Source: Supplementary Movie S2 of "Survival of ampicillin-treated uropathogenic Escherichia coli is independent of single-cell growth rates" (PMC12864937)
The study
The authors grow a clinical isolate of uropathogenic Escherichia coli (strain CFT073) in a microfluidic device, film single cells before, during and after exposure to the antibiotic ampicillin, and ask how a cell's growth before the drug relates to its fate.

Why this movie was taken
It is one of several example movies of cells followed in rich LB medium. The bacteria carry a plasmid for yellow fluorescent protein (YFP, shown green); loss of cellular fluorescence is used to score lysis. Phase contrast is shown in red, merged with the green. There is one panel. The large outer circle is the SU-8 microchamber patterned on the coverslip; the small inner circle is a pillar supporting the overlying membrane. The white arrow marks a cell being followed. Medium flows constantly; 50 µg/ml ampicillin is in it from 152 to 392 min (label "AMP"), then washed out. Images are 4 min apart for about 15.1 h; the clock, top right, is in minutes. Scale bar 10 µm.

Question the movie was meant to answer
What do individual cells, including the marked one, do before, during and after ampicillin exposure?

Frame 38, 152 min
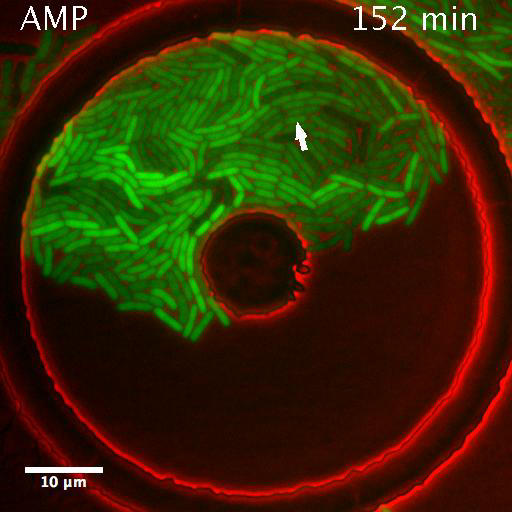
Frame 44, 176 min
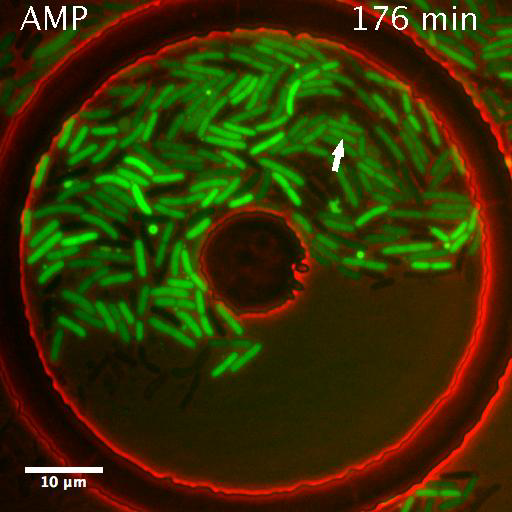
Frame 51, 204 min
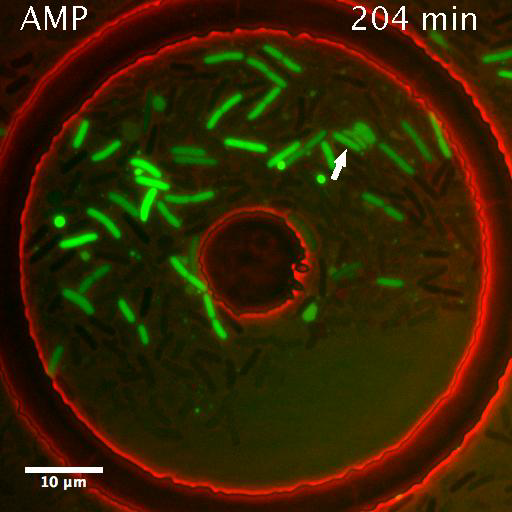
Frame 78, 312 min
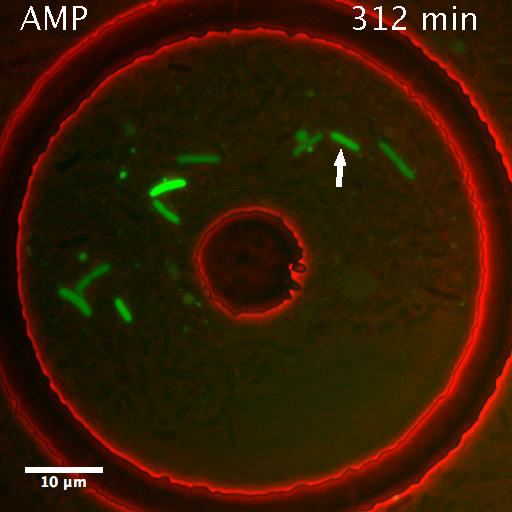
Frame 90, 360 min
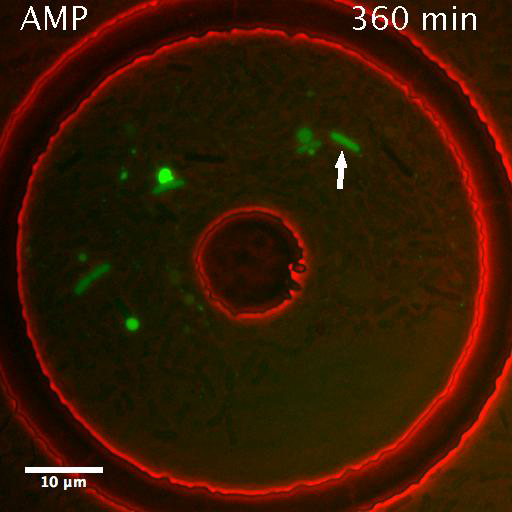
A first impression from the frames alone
A cell from a fast-dividing lineage, newborn at drug arrival, grows under ampicillin, arrests without lysing, waits about four hours after washout, then divides. Seen: the marked line divided about every 30 min up to 148-152 min. The newborn lengthened from about 2.2 to 3.7 µm in the first 24 min of drug, stalled near 4 µm, and stayed rod-shaped and YFP-positive through 392 min. It lengthened again from about 620-640 min and became two rods by 772-792 min. Established: β-lactams kill mainly cells that are building wall, so pre-existing dormancy is the usual account of survival. Inference: tolerance here was entered during exposure, because the cell elongated for most of a normal cycle with drug present and then stopped. Being newborn, and so not due to septate, may have spared it failure at mid-cell.

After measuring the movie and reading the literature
Growing bacterium stalls in ampicillin, later regrows
A normally dividing bacterium born about when ampicillin arrived kept lengthening for roughly 25 minutes, stalled for hours without bursting, and regrew about four hours after washout; the paper reports and plots this behaviour, and seven of eight neighbours that later burst had stalled too.

Why this cell stalled and why it lived cannot be tested here: the movie carries no stress, energy or drug reporter, and there is one survivor per chamber. What it did can be measured.

Its line was dividing normally, and its parent split at 144-152 min, just as ampicillin was switched on. I followed the arrowed daughter every four minutes and found no change of cell; the weakest stretch is 172-184 min, when it lies in a stack of parallel rods. It lengthened from about 2.4 to about 3.7 µm in the first half hour, near normal or a little slower. It then stalled at 4.0-4.2 µm until washout, stayed rod-shaped and fluorescent, began to lengthen again at about 620-640 min, and showed as two rods by about 776 min.

Two controls limit what this means. First, the whole colony kept expanding until about 160 min, and mass lysis came at 172-204 min. Some of the 'growth under ampicillin' is simply growth before the drug had its effect. Second, the stall is not peculiar to the survivor. Of eight other rods followed in the chamber, seven had stopped lengthening and one had not; all eight lysed. Two of the stalled seven gave only a short record. So arrest during exposure is real, but does not by itself explain why this cell lived.

The newborn idea is not supported. The paper's six plotted growing survivors appear to have been born roughly 0-22 min before the drug (read by eye), as random sampling of a 30-minute cycle would give. Their equally young sisters died. Birth size and pole age made no difference. In its favour, six of the seven stalled rods that lysed were longer than the survivor; against, the S1 and S5 survivors stalled at about 5 µm. Age at drug arrival was not formally tested.

Plateau and regrowth repeat in S1 and S5, with delays of about 100 and 10 min against 240 min here; S5 starts in drug. S3's survivor was already non-growing.

The source paper reports this result: Movie S2's legend calls the cell a growing survivor, the text gives 20 of 24 survivors growing beforehand and a median lag of 218 min, and Fig. 2a plots the same curve. Fig. S2 could not be displayed. PMC12074638 describes a laboratory-strain cell that behaved alike. Confirmed, and already in print.

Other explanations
1) Delay before the drug acts (about 75% likely to explain much of the 'growth under ampicillin'). For: bulk fluorescent area still rose to 160 min and mass lysis came at 172-204 min; drug must diffuse through a membrane. Against: the marked cell was still elongating at about 172 min, after lysis had begun nearby.
2) Newborn status spared it from mid-cell failure (about 10%). For: born at 148-152 min; the S1 survivor was born at about 140-144 min; six of seven stalled rods that lysed were longer. Against: plotted ages look like ordinary sampling, equally young sisters died (Fig. 2a), and the one short lengthening rod (2.5 µm) also lysed.
3) Arrow jumps to another cell (about 5%). Against: stepwise tracking. For: crowding at frames 43-46.
4) Pre-existing slow growth (under 5%). Against: division at 144-152 min and continued elongation. For: elongation in drug may already be slightly slower than 30 min doubling.
5) Plateau produced by thresholding or bleaching (under 5%). Against: the same measure detects regrowth in S1, S3, S5 and in this cell later.

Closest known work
PMC12864937 (source; opened): same observation, reported and plotted.
PMC12074638 (eLife 2025; opened): MG1655 and MF1, 200 µg/ml ampicillin. Most persisters from exponential phase were growing beforehand; some stopped after the first division under drug, and one resumed division about 6 h after removal. Differs in strain, dose and device.
PMC10090945 (opened): resuscitation after ampicillin, delay tied to drug dose and efflux, with damage. Differs: starts from stationary-phase cells.
PMC10333910 (abstract only): lysis probability rises with filamentation under β-lactam.
Left as new: only the small count that 7 of 8 neighbours that later lysed had also stalled.

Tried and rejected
Cell switch at 152-212 min: checked frame by frame, not found. Newborn advantage: compared with Fig. 2a birth times, Fig. 2c and S1; no sign of enrichment, not formally tested. Arrest as a survivor-specific trait: rejected in this chamber, since 7 of 8 rods that lysed had stalled. YFP loss as a readout of stopped synthesis: rejected, bleaching confounded. Other short tracks in a check (round bodies, fragments, or cells outside the chamber) were not counted. The first length script failed on an import error.

